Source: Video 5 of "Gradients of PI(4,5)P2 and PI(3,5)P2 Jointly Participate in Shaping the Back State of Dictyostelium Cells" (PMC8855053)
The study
The authors use Dictyostelium discoideum cells to ask how proteins are placed at particular regions of the plasma membrane in polarised cells, and whether membrane phosphoinositide lipids play a part. Teep1, a protein with two PH domains, is the main protein studied.

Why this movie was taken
It is part of tests in which one lipid, PI(4,5)P2, is acutely manipulated. Wild-type (WT) cells co-express a membrane-anchored FKBP and Inp54, a PI(4,5)P2-specific phosphatase, fused to mCherry-FRB; rapamycin makes FRB bind FKBP. Cells are treated with latrunculin A, which disrupts the actin cytoskeleton. Left panel: mCherry-FRB-Inp54 (red, labelled Inp54). Right panel: Teep1-GFP (green, labelled Teep1). The two panels appear to show the same cell. Rapamycin is added at 02:15. Frames are 15 s apart; the printed clock (min:s) runs from 00:00 to 24:45. Scale bar 5 µm.

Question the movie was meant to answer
Where are Inp54 and Teep1 in the cell before and after rapamycin, and does either distribution change over time?

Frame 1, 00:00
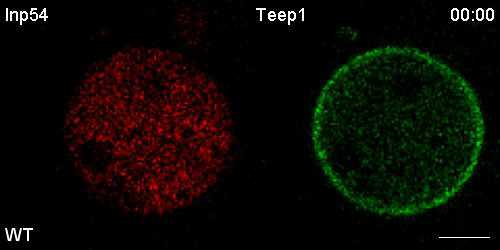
This Dictyostelium cell is at rest before the perturbation, with the phosphatase held away from its substrate and Teep1 at the plasma membrane. Latrunculin A has disrupted its actin, so the cell is round, without protrusions, and any targeting that remains does not need an intact actin cortex. In other work on migrating amoebae, PI(4,5)P2 is enriched in the inner leaflet of the back and sides and depleted at the protruding front, making it a candidate cue for placing proteins.

Inp54 fills the cytosol with no rim at the cell edge; it is missing only from a rounded compartment near the periphery, probably a vacuole. Its FKBP anchor should already be in the membrane, though it is unlabelled here. Teep1 forms a nearly continuous ring around the whole circumference, above a weaker cytosolic pool, so the membrane shows no obvious front or back in this section.

Rapamycin should join FRB to FKBP, bringing Inp54 to the membrane, where it can remove the 5-phosphate of PI(4,5)P2 to yield PI4P. If Teep1 depends on PI(4,5)P2, directly or indirectly, it should shift to the cytosol; if other lipids or proteins hold it, the ring should persist. Lipid levels themselves are not reported here.

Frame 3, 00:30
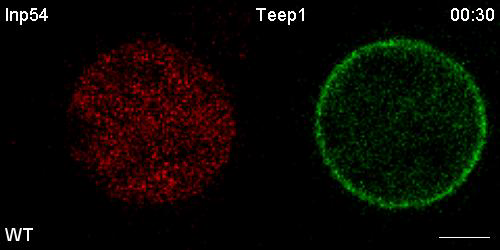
The resting arrangement holds: without rapamycin, Inp54 stays in the cytosol with no rim at the cell edge, and Teep1 remains in a closed ring around the whole membrane with a weaker cytosolic pool. Having FKBP at the membrane is therefore not enough to draw in visible amounts of FRB-Inp54, so the phosphatase is probably acting little on PI(4,5)P2 yet. The small differences in Teep1 brightness around the ring are no larger than frame-to-frame noise, and they give no sign of a front or back forming.

The rounded compartment that excluded Inp54 near the periphery is no longer distinct at its earlier position. A contractile vacuole may have emptied, as these organelles do repeatedly in Dictyostelium, but it could equally have drifted out of the optical section; the movie cannot separate these. Either way, Teep1 at the membrane is undisturbed, giving a steady baseline for the recruitment test.

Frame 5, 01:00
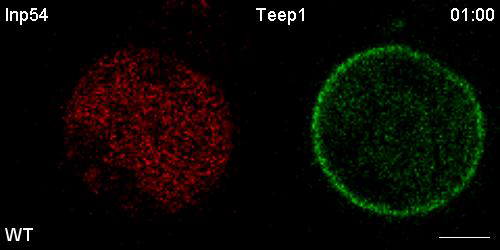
The system remains at its pre-rapamycin baseline: Inp54 is still cytosolic with no rim, and Teep1 still surrounds the whole cell. The stability of the ring with actin disrupted suggests that Teep1's membrane attachment is being maintained without an intact actin network, although the movie cannot show whether PI(4,5)P2 provides it.

Inside the cell, Inp54 becomes sparse in patches whose positions differ between successive frames, and by 01:00 a gap lies close to the membrane. Teep1 traces an unbroken, convex outline past this gap, so the membrane has not been pulled in; the cytosol there is probably displaced by a vacuole. Filling and emptying contractile vacuoles could shift on this timescale, but so could organelles drifting through the section, and the weak, noisy Inp54 signal makes their borders uncertain.

One side of the cell is slightly flattened at 01:00, without local loss or enrichment of Teep1. This is probably passive deformation of a soft cortex rather than polarisation.

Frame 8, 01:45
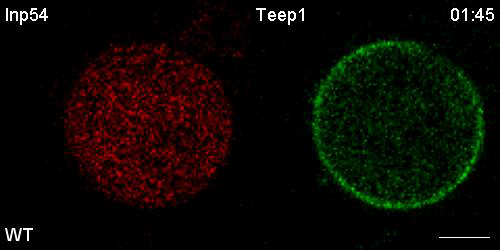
A large vacuole comes and goes beneath the plasma membrane. The irregular gaps at 01:00, with an island of cytosol between them, give way by 01:15 to one rounded void about 5 µm across. This suggests that smaller vacuoles fused or swelled. Both Inp54 and Teep1 are excluded from it, which strengthens the earlier vacuole reading. It keeps its size and place at 01:30, and by 01:45 cytosol has refilled the space.

Loss within 15 s beside the membrane would fit a contractile vacuole expelling water; in other work a labelled contractile vacuole lasted about half a minute in cells placed in water, but latrunculin makes these vacuoles collapse (PMC7262877). Normal discharge is therefore uncertain in this cell, no pore is visible, and movement of the vacuole out of the section is at least as likely.

Teep1 does not outline the vacuole while still marking the plasma membrane beside it, so it distinguishes between these membranes, perhaps by their lipids or resident proteins. The ring remains around the cell, with only minor unevenness, and Inp54 still forms no rim. The pre-rapamycin baseline therefore holds.

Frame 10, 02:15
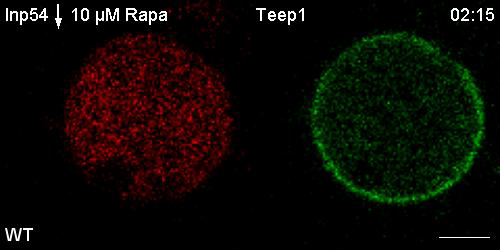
Rapamycin is added at 02:15, but the cell shows no response yet: Inp54 is still spread through the cytosol with no rim, and Teep1 still encircles the cell above its weaker cytosolic pool. This frame is therefore effectively the last baseline. The drug must still mix, cross the membrane and bridge FRB to FKBP before Inp54 can accumulate there, and in other cells this typically takes tens of seconds to minutes.

Meanwhile another vacuole fills beneath the plasma membrane. A small Inp54-free gap is present at the periphery by 02:00 and has widened to roughly 4 µm by 02:15, following the refilling of cytosol at 01:45. This reappearance within half a minute makes a repeating contractile vacuole cycle more likely, although drift through the section is still possible. Teep1 remains continuous in the plasma membrane over the vacuole and does not line its inner side, so its preference for the plasma membrane is intact as the test begins.

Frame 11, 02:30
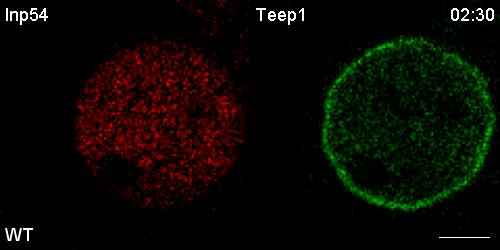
Fifteen seconds after rapamycin, recruitment is not yet detectable: Inp54 still fills the cytosol right up to the cell edge without a rim, and Teep1 still forms a closed ring over a weak cytosolic pool, with its membrane-to-cytosol contrast at the baseline level of about fourfold. Some FRB–FKBP pairs may already be forming, but too few to stand out against the noisy cytosolic signal, so the persistence of Teep1 says nothing yet about whether it needs PI(4,5)P2.

The whole cell has shifted by about 1 µm while staying round and keeping its ring intact. Fluid flow from the drug addition may have pushed it, but the cell made a shift of similar size before the drug, so a loosely attached cell rocking passively is enough to explain this; with disrupted actin it cannot crawl normally.

The vacuole beneath the membrane remains, about 4 µm across, and excludes both proteins, with Teep1 continuous over it at the plasma membrane. It has not emptied, and a second, smaller gap deeper in the cytosol is probably another vacuole or organelle entering the section.

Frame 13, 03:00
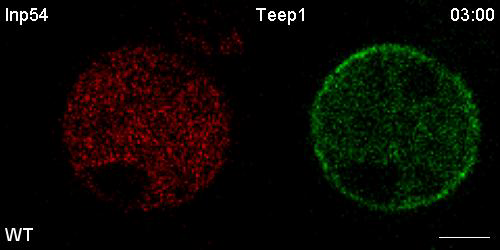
Teep1 is leaving part of the plasma membrane, although Inp54 recruitment is barely detectable. The cytosolic Teep1 pool begins to brighten at 02:45, only 30 s after rapamycin, and by 03:00 is about 35–40% above baseline. The loss from the membrane is one-sided: by 03:00 the ring has fallen to roughly half along the side that borders the large vacuole, while the upper side opposite keeps a strong band. The Inp54 cytosol has not brightened, so a general gain in signal cannot explain this, and a simple change of focus does not readily explain a sharp band on one side with a loss on the other, although the section has changed slightly.

An early, one-sided release is hard to attribute to loss of PI(4,5)P2 while Inp54 is still cytosolic, though an unseen recruited fraction could act catalytically. A signalling response is an alternative: in other work, brief shear flow briefly activates Dictyostelium leading-edge signalling and moves back proteins from cortex to cytosol (PMC8415421). Whether the drug addition did that here is a guess.

The peripheral vacuole still measures about 4.5 µm and excludes both proteins. It has shifted along the membrane since 02:30 without clearly growing.

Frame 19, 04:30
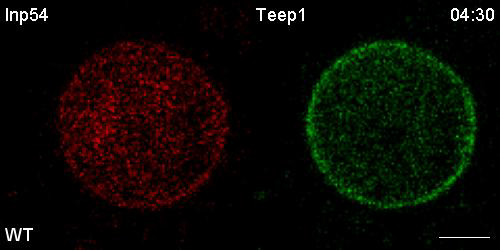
Two things happen in this interval: Teep1 leaves one part of the membrane and comes back, and Inp54 begins to arrive. At 03:15–03:45 Teep1 is lost from the lower membrane, nearly completely along a stretch at 03:30, while the upper membrane keeps its strong band and the cytosol holds about 40% more Teep1 than before rapamycin. Membrane-to-cytosol contrast falls to about twofold, then the ring closes again by 04:15 at about threefold, below the original fourfold. The one-sidedness and the matching cytosolic gain favour a brief local release over focus alone. It reverses as Inp54 accumulates, so it is not a simple readout of PI(4,5)P2 removal; a brief front-like patch is possible, since cells with disrupted actin can still form such domains in other work (PMC10933043), but no front marker is present here.

Inp54 forms a faint rim along roughly half of the cell edge at 04:00–04:30, about two minutes after rapamycin, including stretches without a vacuole. Most Inp54 is still cytosolic, so FRB–FKBP bridging is at an early stage. Inp54 is also brighter in a patch several micrometres across inside the cell from 03:15 to 04:30, without matching Teep1; this may be a nucleus or another compartment.

The large vacuole excluding both proteins lies farther along the membrane at 04:00 and is not distinct by 04:15, so it has moved or emptied.

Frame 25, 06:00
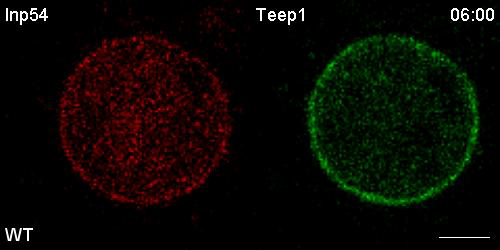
Inp54 recruitment is now more convincing and has spread. By 06:00, nearly four minutes after rapamycin, a thin, broken rim of Inp54 follows most of the cell edge, including stretches with no large vacuole beneath. This makes cytosol squeezed against the membrane an unlikely explanation. The cytosol has dimmed by about a quarter since before rapamycin, as expected if FRB–FKBP pairing is drawing down the free pool, although bleaching could contribute. Much Inp54 is still cytosolic, so recruitment is gradual and incomplete.

Teep1 remains in a closed ring alongside the recruited phosphatase, but it has not returned fully to its baseline: the membrane is about 10% dimmer and the cytosol about 10–15% brighter than before rapamycin, giving roughly threefold instead of fourfold contrast. A small part of Teep1 may therefore have shifted to the cytosol, while most stays bound. Either enough PI(4,5)P2 remains, or Teep1 is held largely by something else; without a lipid reporter, the movie cannot decide.

A vacuole about 4–5 µm across that excludes both proteins reappears near the membrane at 05:00–05:15 and is largely gone by 05:30. It may have emptied or left the section.

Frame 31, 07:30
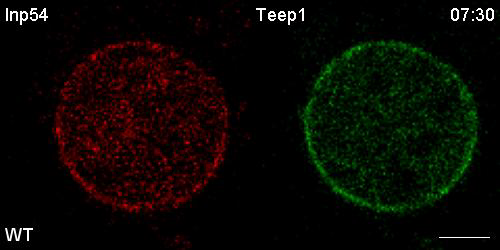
The plasma membrane keeps accumulating Inp54, so rapamycin-driven recruitment is still progressing more than five minutes after the drug was added. The broken rim of 06:00 is more continuous by 07:30, clearest along the lower half of the cell, and stands out better because the cytosol just inside has thinned. Rim signal holding while the cytosol dims favours transfer to the membrane over bleaching alone, which should dim both. A sizeable cytosolic pool remains, so not all Inp54 is bound.

Teep1 still encircles the cell alongside the phosphatase. Its ring is somewhat weaker against the cytosol than at 06:00, especially along the upper arcs from about 06:45, while the lower membrane stays brighter. This could be an early partial release as PI(4,5)P2 falls, but bleaching, focus or the earlier kind of fluctuation could explain it. There is no wholesale loss, so Teep1 tolerates this much Inp54 at the membrane so far; how much lipid remains is unknown.

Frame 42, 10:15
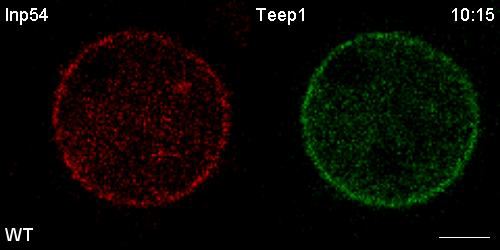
Inp54 now occupies most of the plasma membrane: eight minutes after rapamycin, its rim can be followed around nearly the whole cell, including the upper arcs that were patchy at 07:30. The change is gradual, with the cytosol dimming as the rim becomes more complete, so FRB–FKBP pairing probably continues to draw down the free pool. Some Inp54 remains cytosolic.

Teep1 still rings the cell alongside the phosphatase. Its brightness shifts from one stretch of membrane to another, but its contrast with the cytosol holds near threefold and the cytosol shows no further gain while membrane Inp54 keeps rising. The modest drop since before rapamycin has therefore not grown. This coexistence argues against Teep1 needing high PI(4,5)P2 for most of its binding, provided the enzyme is active and the lipid is actually falling.

Two kinds of interior space can now be told apart. Spaces at 08:15 and 10:15, near the membrane, exclude both proteins and are probably vacuoles. Others, for example at 08:30 and 09:30, exclude Teep1 but still contain Inp54 at about the cytosolic level, so they are not empty fluid compartments as far as Inp54 is concerned; nuclei that admit this fusion are one possibility. A small Inp54-rich spot without Teep1 also appears inside the cell at 09:30.

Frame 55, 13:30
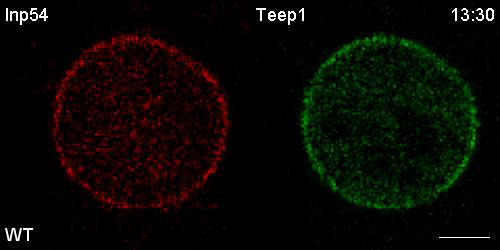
Inp54 recruitment is approaching a plateau: more than eleven minutes after rapamycin, the phosphatase is still held around most of the plasma membrane, and the rim gains little over this interval. The cytosol dims slightly further, through continued FRB–FKBP pairing, bleaching or both, but a residual pool remains, perhaps because anchor sites are limiting.

Teep1 still encircles the cell, with only shifting unevenness and no cytosolic gain; its contrast stays near threefold. Three more minutes of coexistence with membrane Inp54 weaken a simple model in which Teep1 needs high PI(4,5)P2 to stay bound, though the lipid's actual level remains unmeasured.

The Inp54-rich spot first seen at 09:30 recurs at changing positions, clearest at 10:30, 11:15, 11:45, 12:00 and 12:30. Teep1 shows no counterpart. It may be an endosome carrying some FKBP anchor, or a lysosome retaining mCherry, which resists degradation.

Spaces that exclude both proteins are visible at 11:45 and 12:00, probably vacuoles. Most other rounded spaces, including the pair at 12:30 and a larger one at 13:00, are poor in Teep1 only and hold Inp54 at two-thirds or more of the cytosolic level. They are better explained by nuclei or by other compartments that contain the mCherry fusion than by empty vacuoles.

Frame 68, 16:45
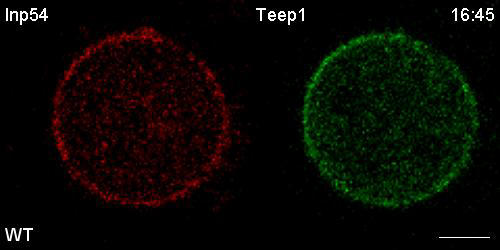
Inp54 and Teep1 continue to share the plasma membrane more than fourteen minutes after rapamycin. The Inp54 rim persists around most of the cell, and its cytosolic pool is now sparse, so recruitment looks sustained and near its plateau. Teep1 still surrounds the cell, but its contrast with the cytosol eases from about 2.9-fold to 2.7-fold over this interval as the cytosol brightens slightly, which would fit a slow, partial release, though the change is small.

One upper arc of the membrane flattens slightly from about 15:00, and both rims become faint there by 16:15, partly recovering by 16:45. Selective release of Teep1 would not be expected to take anchored Inp54 with it, so this shared dip more probably reflects membrane that has tilted or indented relative to the optical section. That also cautions against reading other local weak stretches of Teep1 as PI(4,5)P2-dependent loss. A small bud carrying both proteins stands out from the membrane at 16:30, a brief local bulge that does not spread.

Rounded spaces poor in Teep1 appear at 14:15, 15:15 and 16:15 in different positions. Inp54 is not excluded from them, so they are more likely nuclei or mCherry-containing organelles drifting through the section than vacuoles filling and emptying.

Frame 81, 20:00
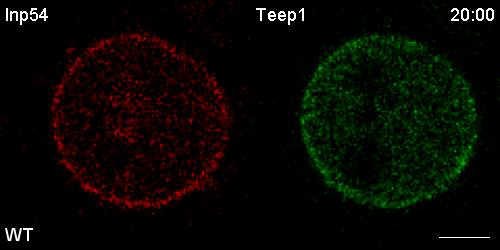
The cell keeps Inp54 at the plasma membrane, with recruitment on a plateau: nearly 18 minutes after rapamycin, the rim persists around most of the cell, brightest along the lower side, over a sparse cytosolic pool.

Teep1 still outlines the cell and has not been released wholesale, but its balance is shifting toward the cytosol. Averaged over 17:00–20:00, the membrane is about 2.4 times the cytosol, down from 2.7 in the previous interval, with the membrane slightly dimmer and the cytosol slightly brighter. Bleaching alone would dim both, so a slow partial release is the likelier reading; falling PI(4,5)P2 could cause it, but no lipid reporter shows that. One upper arc stays weak from about 18:30 in both proteins, to a similar degree, so that arc reflects membrane geometry more than local loss of Teep1.

A rounded Teep1-poor space 4–5 µm across is clear at 17:15 and moves several micrometres by 19:00, with a second about 3.5 µm across beside it by 19:15. Inp54 is present inside both at close to the cytosolic level, with occasional brighter spots in or beside them. Such persistence, movement and content suggest nuclei, or endolysosomes retaining mCherry, drifting in the cell; two at once would suit a multinucleate cell, but there is no nuclear marker.

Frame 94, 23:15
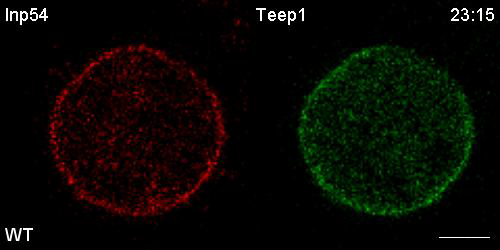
Teep1 remains at the plasma membrane 21 minutes after rapamycin, alongside a sustained Inp54 rim that shows no further clear gain. The shift toward the cytosol persists: even when the ring looks closed at 20:30–21:30, membrane-to-cytosol contrast is about 2.4-fold, no higher than in the preceding three minutes, and it eases to about 2.2-fold by 22:00–23:15. This is a slow, partial decline, with much Teep1 still bound. It would suit gradual loss of PI(4,5)P2 with other lipids or proteins holding the rest, but focus and bleaching may add to it.

The upper arc is faint at 23:15 in Inp54 as well as in Teep1, and at times fainter in Inp54, so it is not a site of selective Teep1 release.

A space about 4–5 µm across near the lower membrane excludes Teep1 from 20:30 to 21:45, is not distinct at 22:15, and is back near the same place at 22:30. Inp54 is not excluded from it, and Inp54-rich spots lie at or beside it. A compartment that returns within 15 s at the same size has more likely left and re-entered the section than emptied and refilled; a nucleus or an mCherry-containing organelle remains possible. Teep1 does not enrich around it, so its plasma-membrane preference persists.

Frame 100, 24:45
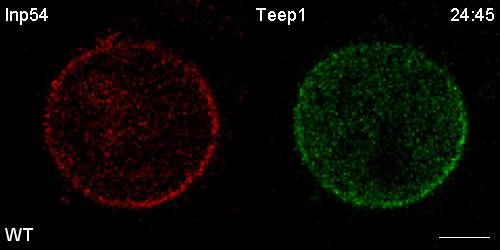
The cell ends the movie with Inp54 held at the plasma membrane and Teep1 still there beside it, 22.5 minutes after rapamycin. Inp54 has clearly moved from cytosol to membrane, and its rim is at a plateau. Teep1 has not followed with a wholesale release, but its membrane-to-cytosol contrast is now about 2.3-fold, against about fourfold before rapamycin: the membrane is roughly 30% dimmer and the cytosol about 20% brighter. The ring is strongest along the lower sides and weak along the upper arc, where the Inp54 rim is weak too.

The simplest reading is that most Teep1 binding survives prolonged membrane Inp54, while a part is lost slowly. PI(4,5)P2 may contribute to that part, with other lipids, possibly including the PI4P that Inp54 produces, or protein partners holding the rest. This depends on Inp54 being active, which a PI(4,5)P2 reporter would have to show.

The upper membrane dents briefly at 23:45–24:00, and a Teep1-poor space comes and goes below the cell centre. Inp54 is not excluded from it, which suits a nucleus or another compartment containing the fusion better than an empty vacuole.

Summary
Rapamycin brings the PI(4,5)P2 phosphatase Inp54 to the plasma membrane by joining FRB to FKBP, testing whether Teep1 depends on that lipid. Latrunculin keeps the cell round, so Teep1's attachment is examined without an intact actin network. Until 02:15–02:30, Inp54 was cytosolic and Teep1 ringed the cell at about four times the cytosolic level. Inp54 formed a faint rim along about half the edge at 04:00–04:30, a broken rim around most of it by 06:00 and a nearly complete one by 10:15. Recruitment plateaued from about 13:30 and lasted to 24:45, as the cytosolic pool thinned.

Teep1 stayed at the membrane throughout, with two changes. From 02:45 to 04:00 it left one side of the cell and brightened the cytosol by about 40%, then returned by 04:15 to about threefold contrast, before Inp54 had accumulated much. Contrast then held near threefold until about 13:30 and declined slowly to about 2.3-fold by 24:45. Whole-cell Teep1 signal changed little, so bleaching explains little of this; the ring at 20:30–21:30 was no stronger than just before.

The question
For Inp54 the answer is clear: cytosolic before rapamycin, partly at the membrane by 06:00, and mainly there by 13:30 through 24:45.

Teep1 is at the plasma membrane before rapamycin and is still there 22.5 minutes after it, alongside Inp54. Acute Inp54 recruitment therefore does not strip Teep1 from the membrane in this wild-type cell. The retention is not complete: the membrane ends about 30% dimmer and the cytosol about 20% brighter. PI(4,5)P2 may contribute to binding alongside other lipids or proteins. Two companion movies help. In a latrunculin-treated cell given cAMP, Teep1 left most of the membrane within 6 s and returned by about 30 s, so full release is easy to see when it occurs. In a PIKfyve-null cell, Inp54 recruitment left little Teep1 ring, with contrast near 1.2-fold by 20–23 minutes, although it was already falling before rapamycin. This suggests that PIKfyve-dependent lipid helps hold Teep1 in wild-type cells. One cell of each kind, no lipid reporter and no inactive-phosphatase control prevent a firm conclusion.

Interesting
The early one-sided loss of Teep1 is too early and too reversible to report lasting PI(4,5)P2 removal. Brief shear flow briefly moves back proteins from cortex to cytosol in Dictyostelium (PMC8415421), so the drug addition could have triggered a short front-like response; this is a guess, and a section change contributes some uncertainty. Vehicle addition with a Ras or PIP3 reporter would test it.

Two kinds of interior space differ in content. Those before 05:30, and a few up to 12:00, exclude both proteins and are probably vacuoles. Most from about 07:15 onward exclude Teep1 but contain Inp54 at close to the cytosolic level; nuclei admitting this fusion, or organelles retaining mCherry, could explain them. I am confident of the difference, less of the identities. Nuclear and endolysosome markers would decide. Teep1 lines neither kind.

The cell is about 16–17 µm across, a section of about 220 µm². In other work normally cultured cells had a median area of 86.5 µm² and only 0.5% exceeded 200 µm² (PMC12824319). It could be multinucleate or fused, which would suit several nuclei in view; nuclear staining would distinguish these.

